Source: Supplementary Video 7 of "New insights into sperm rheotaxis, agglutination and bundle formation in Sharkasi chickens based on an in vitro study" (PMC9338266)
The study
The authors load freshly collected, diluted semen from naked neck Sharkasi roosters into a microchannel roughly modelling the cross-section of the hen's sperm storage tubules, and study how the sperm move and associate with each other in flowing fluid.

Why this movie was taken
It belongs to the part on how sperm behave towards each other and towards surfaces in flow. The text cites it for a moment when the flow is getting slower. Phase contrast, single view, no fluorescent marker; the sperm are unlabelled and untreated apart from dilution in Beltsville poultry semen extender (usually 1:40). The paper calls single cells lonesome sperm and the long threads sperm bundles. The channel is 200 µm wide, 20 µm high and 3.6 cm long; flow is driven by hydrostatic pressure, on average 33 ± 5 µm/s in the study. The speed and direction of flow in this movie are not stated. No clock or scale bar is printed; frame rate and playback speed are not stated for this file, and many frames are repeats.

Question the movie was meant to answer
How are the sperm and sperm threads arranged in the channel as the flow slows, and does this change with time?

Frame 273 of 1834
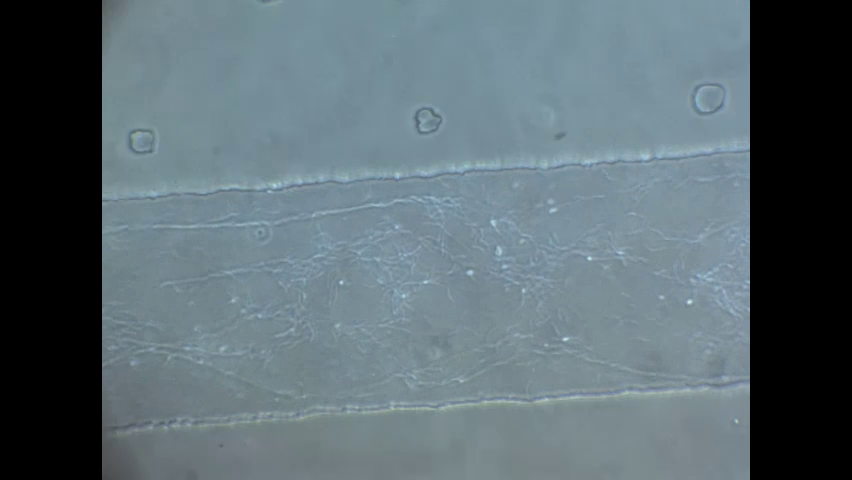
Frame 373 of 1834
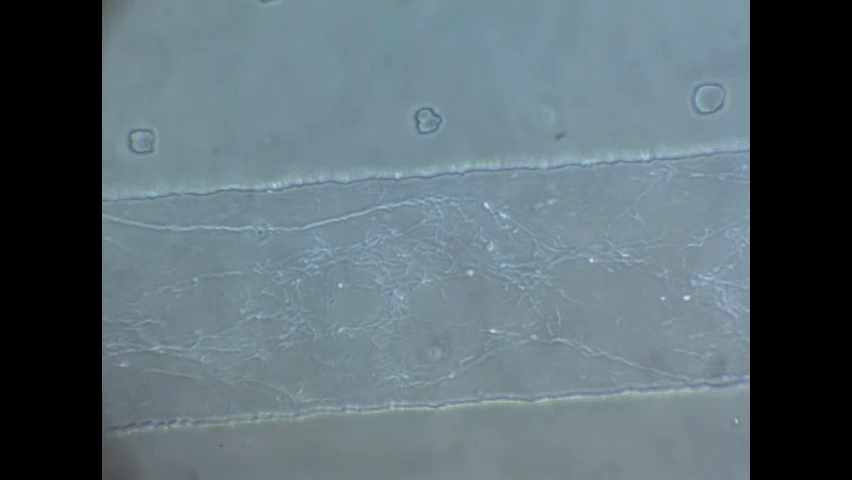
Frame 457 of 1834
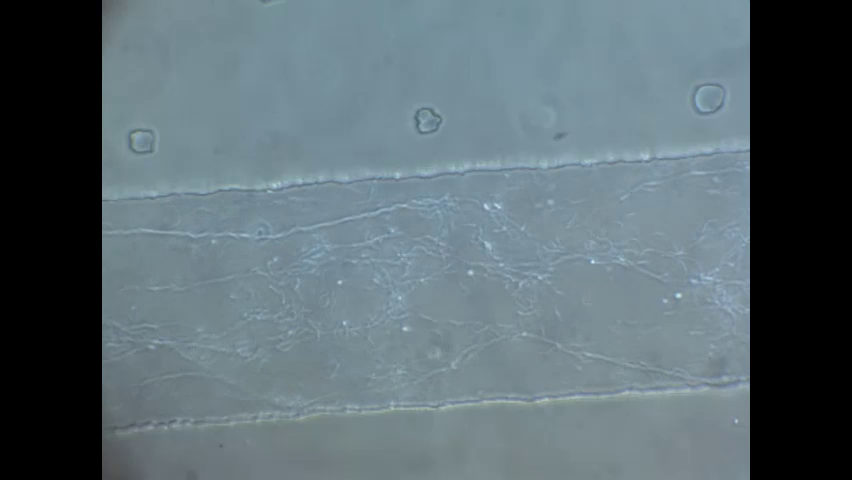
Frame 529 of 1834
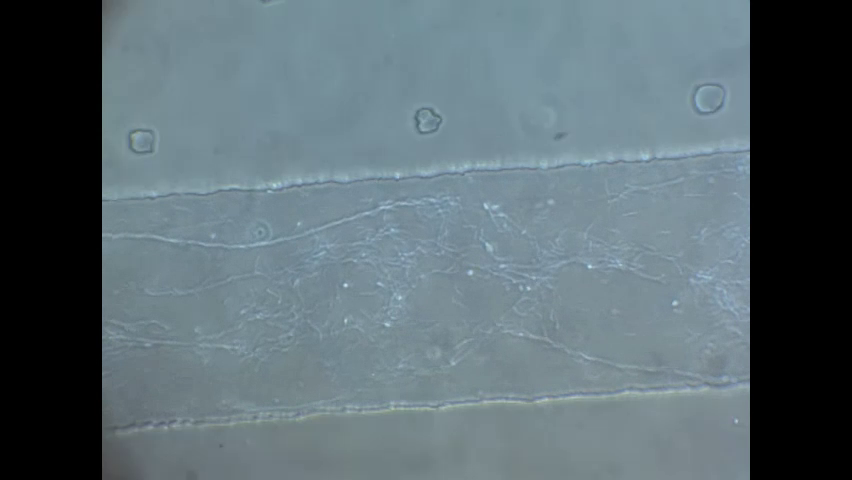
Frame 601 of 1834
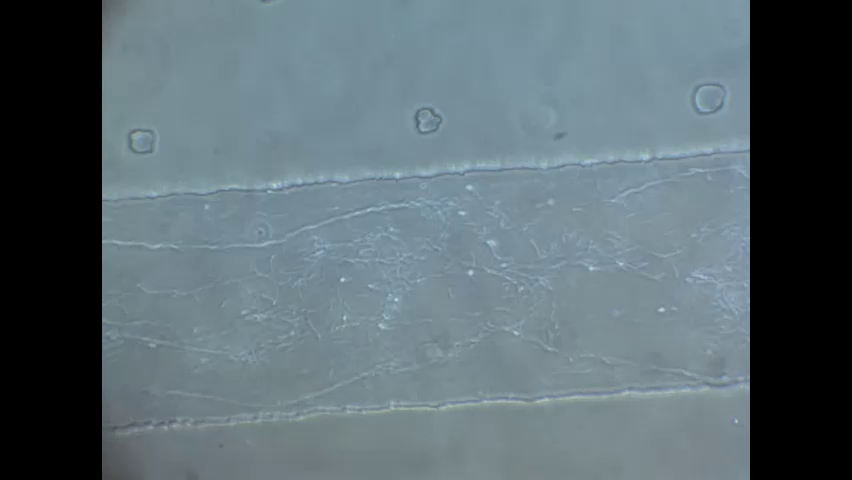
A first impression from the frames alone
Upper bundle's far end sweeps slowly inward for most of the movie, then returns fast. Seen: the notes describe the upper bundle as bending and straightening again and again. Its far end tells a simpler story. From about frame 373 to 1623 it moves almost continuously in one direction, from near the upper wall toward mid-channel, by very roughly 90 to 100 µm (200 µm width as scale). The smaller bends ride on top of this. It then comes back by about 60 to 70 µm in roughly 200 frames, with the largest step between frames 1689 and 1728, while the tuft end stays put. Inference: slow loading and quick release resembles a clamped active filament, or one with follower-force buckling, in which flagellar thrust stores bending until it slips or straightens. Drag from a weakly varying flow could do the same. Only one cycle is seen. Part of the return could be the outer piece breaking off or folding back, since the bundle looks partly doubled near the end.

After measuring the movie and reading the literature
Tethered sperm thread's fast swing-back is mostly apparent
One rope of rooster sperm held at one end really did lean about 80 µm into the channel over most of the movie, but its apparent quick spring back is probably a bend running outward and carrying the faint outer stretch out of sight, not a snap back of the same stretch.

The decisive test, seeing the thread's far end, cannot be run on this movie. Everything below concerns one thread, with one large event and one smaller one.

A long thread of rooster sperm, held at a tuft near the upper wall, trails left out of the picture. The first reader saw its far end lean slowly inward and return quickly, and suggested an active filament storing bending and releasing it.

The slow lean is real. Traced in every kept frame, the thread's height at the picture edge moved about 94 px, roughly 80 µm, from frame 369 to about 1529, with 25 of 29 forty-frame steps inward. The stage did not move, and the tuft wandered by only about 11 px. The turning point is about frame 1530, not 1623.

At the picture edge the return is indeed faster, but it is probably not a swing of the same stretch. From frame 1545 to 1685 the height came back 24 px, at about the rate of the last part of the lean and twice its mean rate. In the fast step, frames 1685-1735, the outer strand grew steeper, from about 44° to 62°, while a bend ran outward and the strand crossed the left edge, faded and was gone by about 1725. The largest jumps are where the trace passes from that strand to the piece that remains. This meets, at least in part, the first reader's refutation: the outer segment detached or left view. I cannot say which. Fading alone is weak evidence, since the outer part also dimmed earlier without being lost.

A smaller event, frames 61-271, also had a bend moving outward with a faint outer stretch. Texture drifted outward in both periods, but this depended on lag, also appeared at frames 501-600, and could be flagellar waves.

Buckling is not excluded for the lean: at frames 1445-1581 the thread bulged against the upper wall. A local flow change is not excluded either: near the fast step some neighbours moved 2-3 px, while a patch further off moved under 1 px.

One comparable thread in Video 6 swept about 20 µm out and back with no fast return. The other three opened movies do not test it.

The paper cites this movie for net formation; the text passages read and Fig. 2 show sticking and nets, not a lean or release. Other figures were read by caption only. Pinned motor-driven filaments that beat are known from simulation.

Verdict: real slow lean, fast return mostly misread, mechanism untested, low interest.

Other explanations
1. Clamped active filament or follower-force buckling with elastic release (first reader's preference). For: the thread bulges against the upper wall at frames 1445-1581, odd for a taut trailing thread; edge-height asymmetry is real. Against: the outer strand steepens and leaves rather than snapping back; one large cycle. Missing tests: force, stiffness, immobilised control. About 12%.
2. Passive drag from changing local flow. For: 23 of 24 straight drifters go left, in weak uneven flow; near the fast step some neighbours do move: network1 by 2.8 px (frame 1681) and 1.6 px (1721), lower-left thread by 2.3 px in each axis (1721), and lower threads show small steps near 1700 in the kymographs. Against: network2 moves 0.7 px or less per 20 frames at 1681-1741, and 1-3 px moves are far below 35 px. Only 19 drifter samples after frame 1650. About 15%.
3. Far end stuck to the lower-left network, then torn off. For: the strand points there and vanishes within about 30 frames. Against: attachment out of view; the thread bulges rather than being taut. Sub-case of the best explanation.
4. Stage drift, splice or repeated frames. Against: debris fixed to 0.2 px; repeats only make steps uneven. Under 3%.

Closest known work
Nearest opened: PMC9338266 (source): same threads, wall attachment, paddle-like heads and net formation; differs in not describing an end lean or return. What is left as new is only a measured slow lean of one tethered thread.
PMC9640612 (opened, keyword passages): same chicken sperm bundles, net in static medium, spiral-like swimming in flow; no tethered bending in the passages read.
PMC12056559 (opened, keyword passages): simulated motor-driven filaments pinned at one end rotate or beat above a buckling force; same idea for the rival, but not sperm threads and no flow-held tuft.
PMC4997318 (abstract only): bacterial streamers in creeping flow deform and fail locally; not sperm.
PMC11285820 and PMC11178357 (abstracts only): follower-force oscillation and cyanobacterial self-buckling; leads only.

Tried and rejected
Particle tracking gave sparse, mixed drifters and no reliable flow-time curve. First patch-motion run crashed, repeated; its 'uppermid' box failed late. Column lag correlations give long apparent lags from one slow event, not used as wave speeds. Texture drift at 30-110 px rejected: fixed ring debris and wall contact cross that window. Video 6 automatic trace locked to the lower wall; kymograph used. Outermost curvature values are smoothing edge artefacts. An earlier draft said neighbouring patches barely moved at the fast step; that held for one patch only and is corrected.

